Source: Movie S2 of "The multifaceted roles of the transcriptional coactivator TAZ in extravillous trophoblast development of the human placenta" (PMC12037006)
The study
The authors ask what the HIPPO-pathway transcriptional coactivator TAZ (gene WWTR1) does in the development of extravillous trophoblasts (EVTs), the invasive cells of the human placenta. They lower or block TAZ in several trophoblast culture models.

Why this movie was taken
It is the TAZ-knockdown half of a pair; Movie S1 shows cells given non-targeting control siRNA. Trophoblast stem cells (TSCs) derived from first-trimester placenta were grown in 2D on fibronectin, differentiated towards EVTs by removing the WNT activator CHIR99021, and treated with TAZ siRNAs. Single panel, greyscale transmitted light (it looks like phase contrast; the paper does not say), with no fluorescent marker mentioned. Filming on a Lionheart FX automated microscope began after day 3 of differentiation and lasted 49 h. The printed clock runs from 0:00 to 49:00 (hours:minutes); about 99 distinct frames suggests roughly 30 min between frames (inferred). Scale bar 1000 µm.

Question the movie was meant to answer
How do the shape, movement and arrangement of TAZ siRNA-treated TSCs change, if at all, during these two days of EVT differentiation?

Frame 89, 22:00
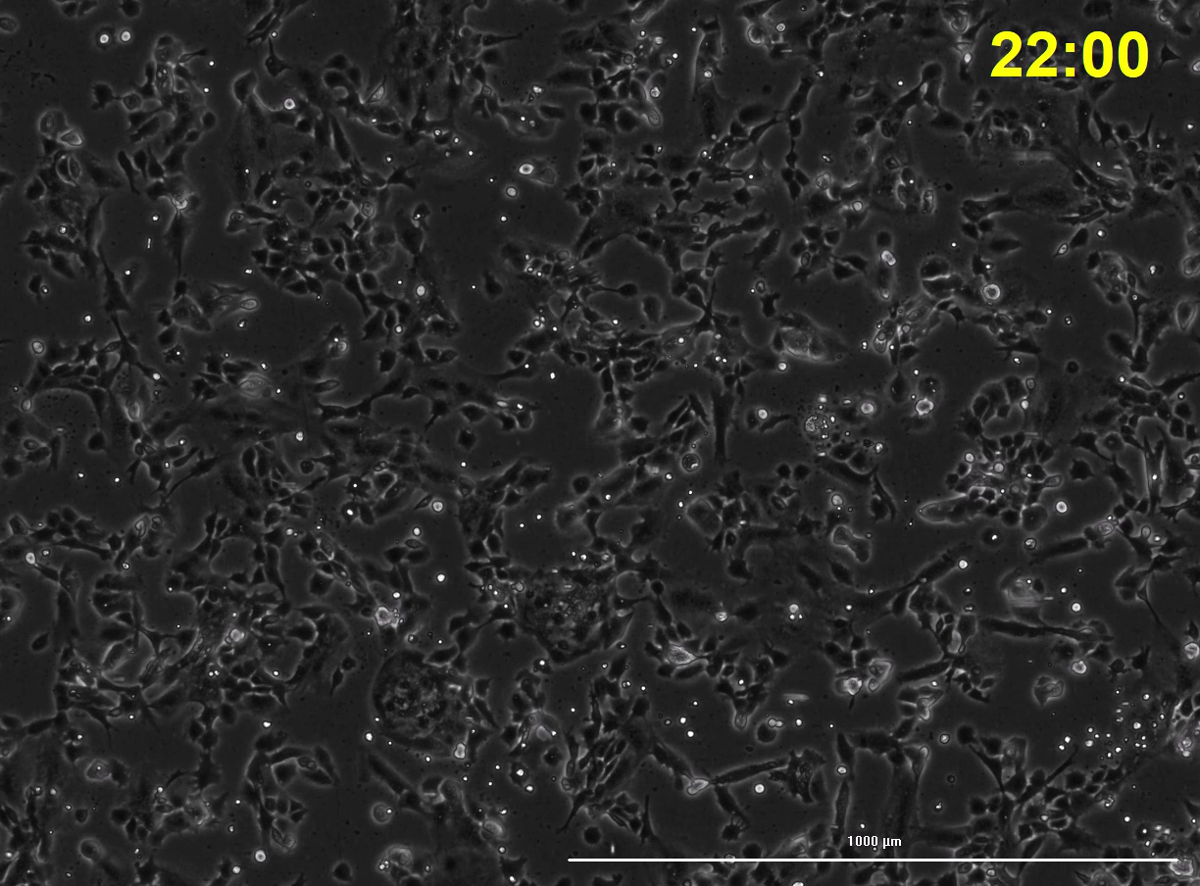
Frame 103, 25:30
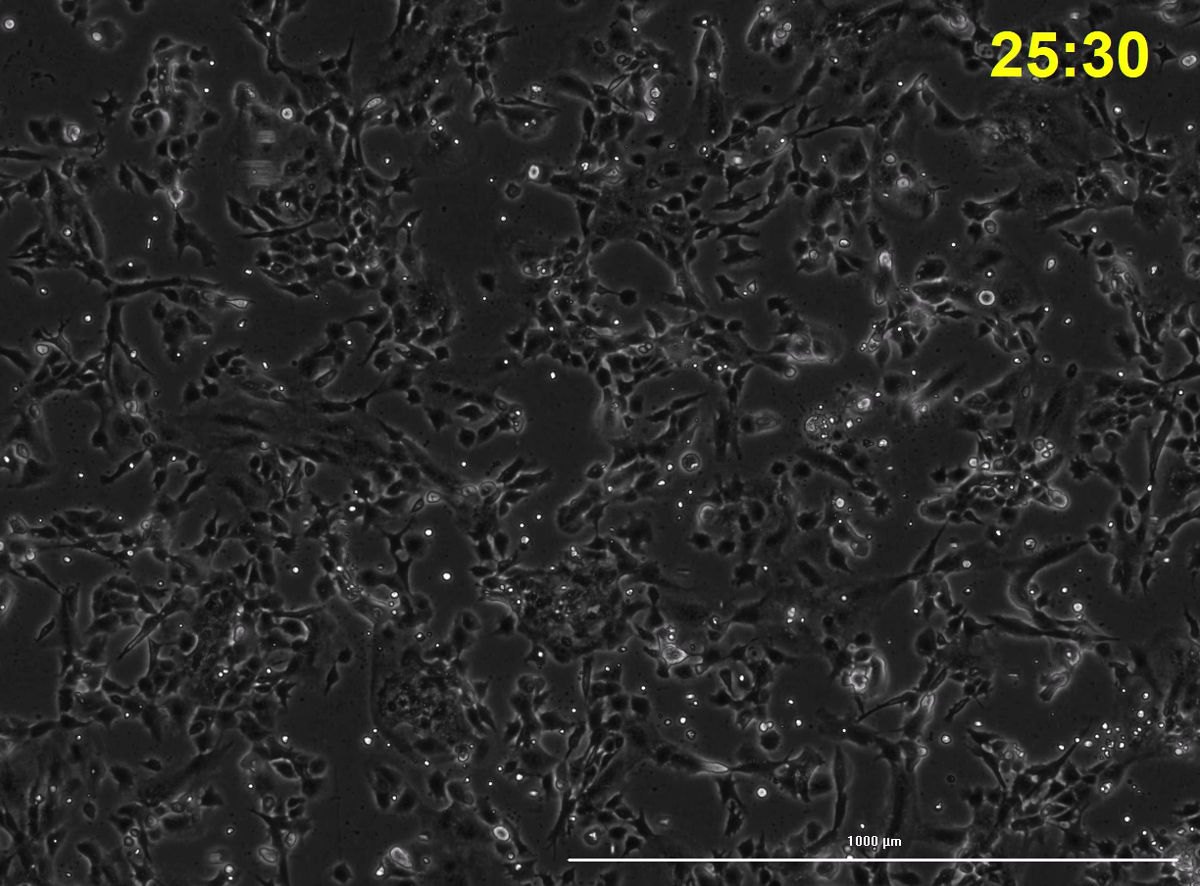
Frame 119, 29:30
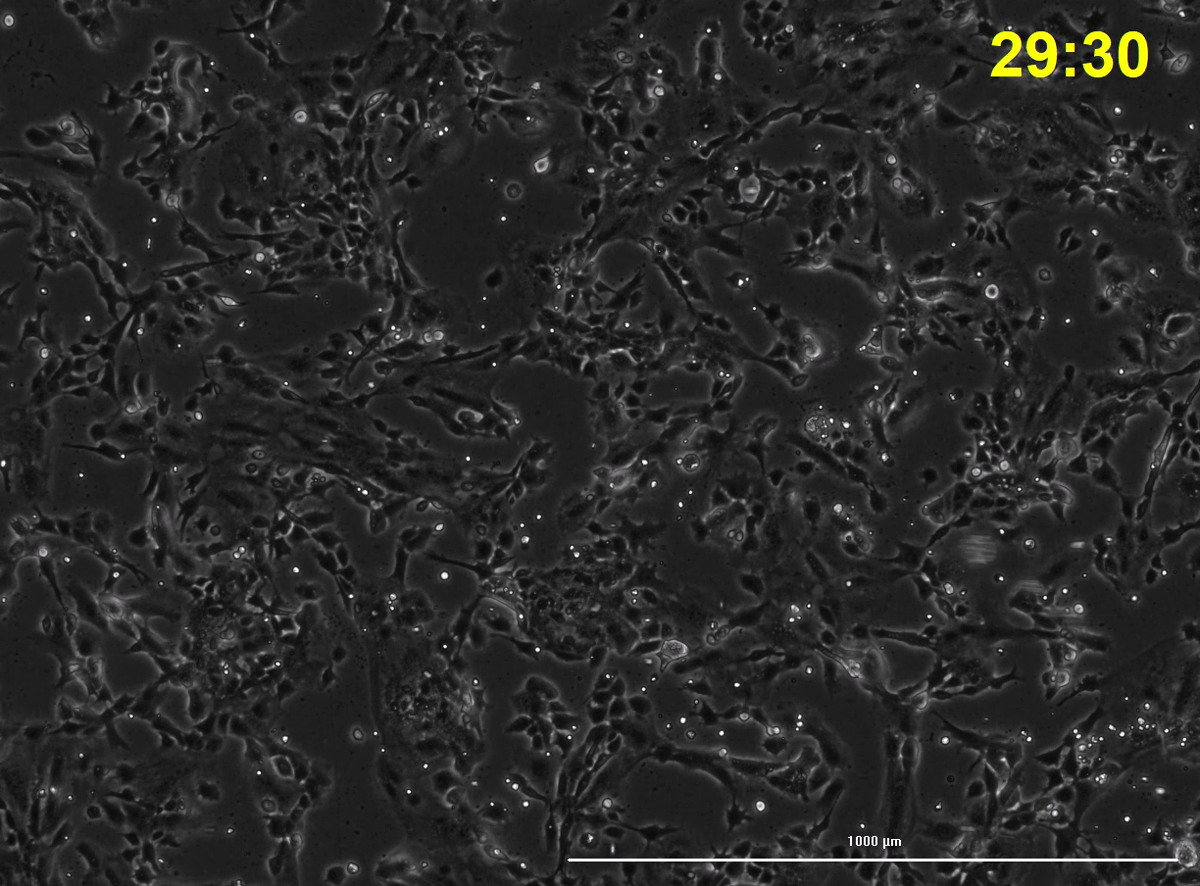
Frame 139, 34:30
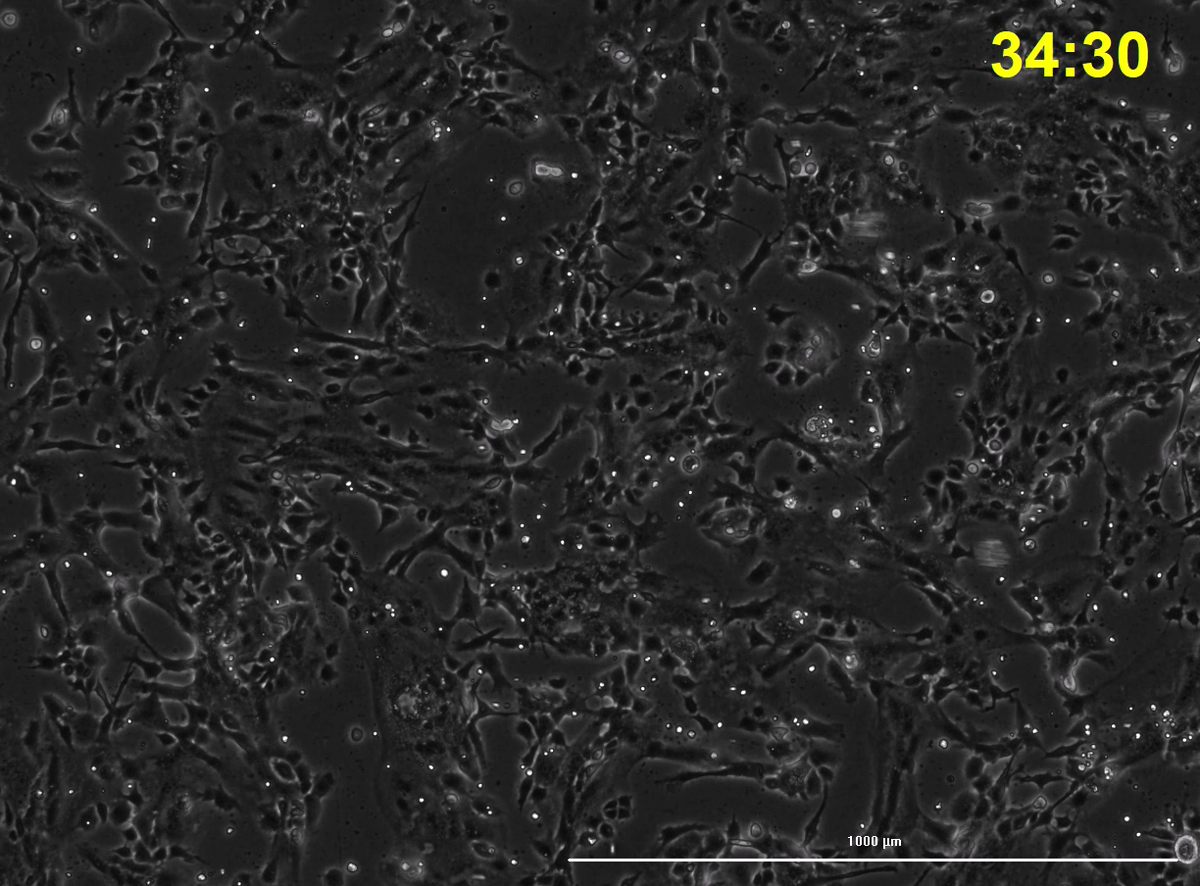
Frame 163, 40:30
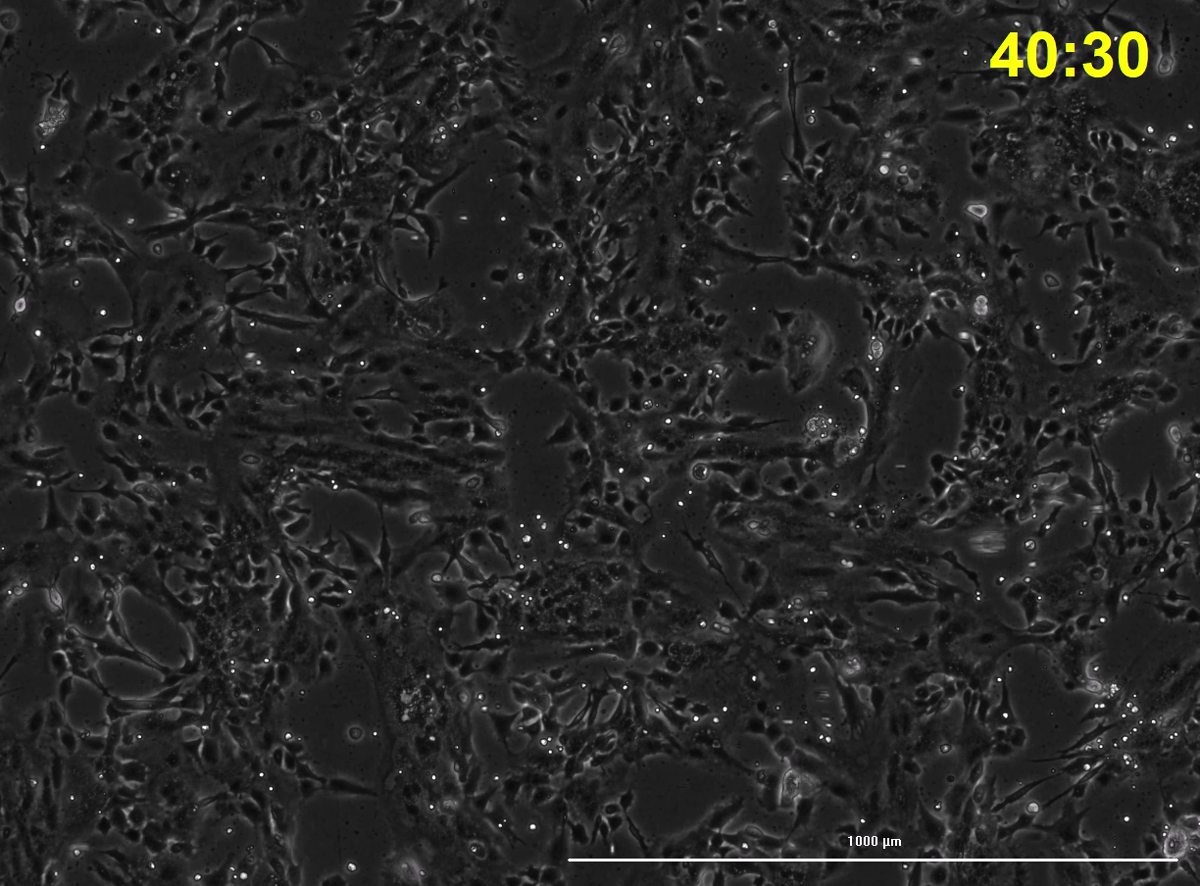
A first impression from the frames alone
Thin granular sheets with many nucleus-like bodies expand in TAZ siRNA-treated cells: possible diversion from EVT to syncytial fate. Seen: from about 20:00 low-contrast, granular sheets appear in which many dark oval bodies lie without resolved borders; they widen to the end. The earlier notes estimate about 14% of the field at 49:00 against 2-4% in control. Established: trophoblast progenitors can become EVTs or fuse into syncytiotrophoblast, and YAP/TAZ-TEAD activity tends to oppose fusion. Inference: lowering TAZ under EVT conditions may not simply arrest cells but release an alternative, fusion-like programme. Very flat, overlapping or stressed mononuclear cells could look the same.

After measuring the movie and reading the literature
Losing TAZ leaves flat, fused-looking placental cell sheets
In one filmed field of placental stem cells with TAZ lowered, flat grainy patches with many nucleus-like bodies keep widening over two days, which the authors themselves report and outline as cell fusion, although the control also makes such patches and fusion is not directly visible in this movie.

The placenta's stem cells can become invasive extravillous trophoblasts or fuse into a many-nucleated syncytium. The first reader saw granular sheets spreading when TAZ was lowered and proposed a diversion to fusion.

Limits first. Fusion cannot be tested in this unlabelled movie: in 0 of 9 patches traced back could I identify a fusion event. There is one field per condition and no rescue. One test went against a TAZ excess: a classifier taught only with control patches ranks the control higher at 49 h, in 2 of 2 versions.

The sheets themselves are real. Enlarged frames at 49:00 show flat granular patches with clustered dark bodies and no visible borders across the field, in a movie without splices or brightness jumps. My first classifier gave 0.9% of the field at 20 h and 13.7% at 49 h, against 0.6% and 1.8% in control, but it was taught mostly with TAZ-siRNA patches and recognised the two control boxes poorly. With balanced teaching the TAZ field exceeds control at 49 h in 9 of 9 versions, by 1.8 to 10-fold; at about 30 h control is the higher in 11 of 11. In shuffled unlabelled tiles at 49 h, large patches were scored in 5 of 8 TAZ and 0 of 8 control tiles, with no difference at 20 h or 34:30. So both fields start patches, and only the TAZ field clearly keeps widening them as flat sheets.

Why is less certain. Control cells draw together into thick bright mounds that contain granular tissue, so part of the contrast may be failure to contract. Of nine traced patches, two came from raised bodies that flattened and seven from already flat cells that gathered granules.

The source paper already reports the finding. It says TAZ-siRNA-treated stem cells "displayed areas of cell fusion", citing this movie, and outlines "areas with STB morphology" in Fig. S4G. Fig. 4E,F shows their reduced migration; Fig. 2 and S2 show the knock-down and HLA-G loss. Fusion is supported with markers in primary extravillous cells and organoids, not in this filmed field. The nearest other paper opened, PMC13641821, links lower YAP/TAZ-TEAD activity to fusion in 3D.

Judgement: sheets confirmed in this field, fusion reading partly supported by the movie and better by the paper, nothing new beyond a time course and a caution about control. A syndecan-1 and border stain of replicate filmed fields would decide fusion against spreading.

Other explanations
1) Failure to contract: both fields make patches, control pulls them into thick, bright-haloed mounds. For: control has as much or more at ~30 h in 11 of 11 variants, and the control-only classifier reverses the ranking at 49 h; control patches seen within mounds; less motile TAZ-siRNA cells (Fig. 4E,F). Against: no large patches in 0 of 8 control tiles at 49 h. ~30% that it explains most of the contrast.
2) Very flat or overlapping mononuclear cells: for, scale about 1.9 um per pixel, and the TAZ field is more covered at the end (untextured gaps 9.6% vs 23.7%). Against: tight nuclear clusters in a shared granular zone. ~20% as main cause of the patches.
3) Stress or early apoptosis: authors report a KRT18 neo-epitope rise; patches persist and spread for many hours. ~5%.
4) Focus, brightness or splice artefact: <2%.

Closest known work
PMC12037006 (source, opened): same movie, same reading. What is left as new is only a rough time course and the caution that control has as many patches at about 30 h. It cites its ref. 39 for TAZ knock-down increasing STB formation in TSCs; probably Ray et al. 2022 PNAS (named), which I could not open. PMC13641821 (passages opened): reduced YAP1/TAZ-TEAD activity goes with spontaneous syncytialization in 3D TSC cultures and LATS inhibition reduces it; differs in 3D, no EVT conditions, no TAZ-specific knock-down. PMC13385426 (search abstract only): aPKC-zeta III promotes trophoblast fusion through LATS1; not opened.

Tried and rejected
A speck-density detector flagged 34% of frame 1, where no sheets are visible; discarded. The single 13.7% vs 1.8% figure was retested with balanced and control-only training and is no longer offered as a robust ratio. Focus, brightness and splice artefacts checked, none found. Direct fusion scoring: 0 of 9 traced patches allowed it.

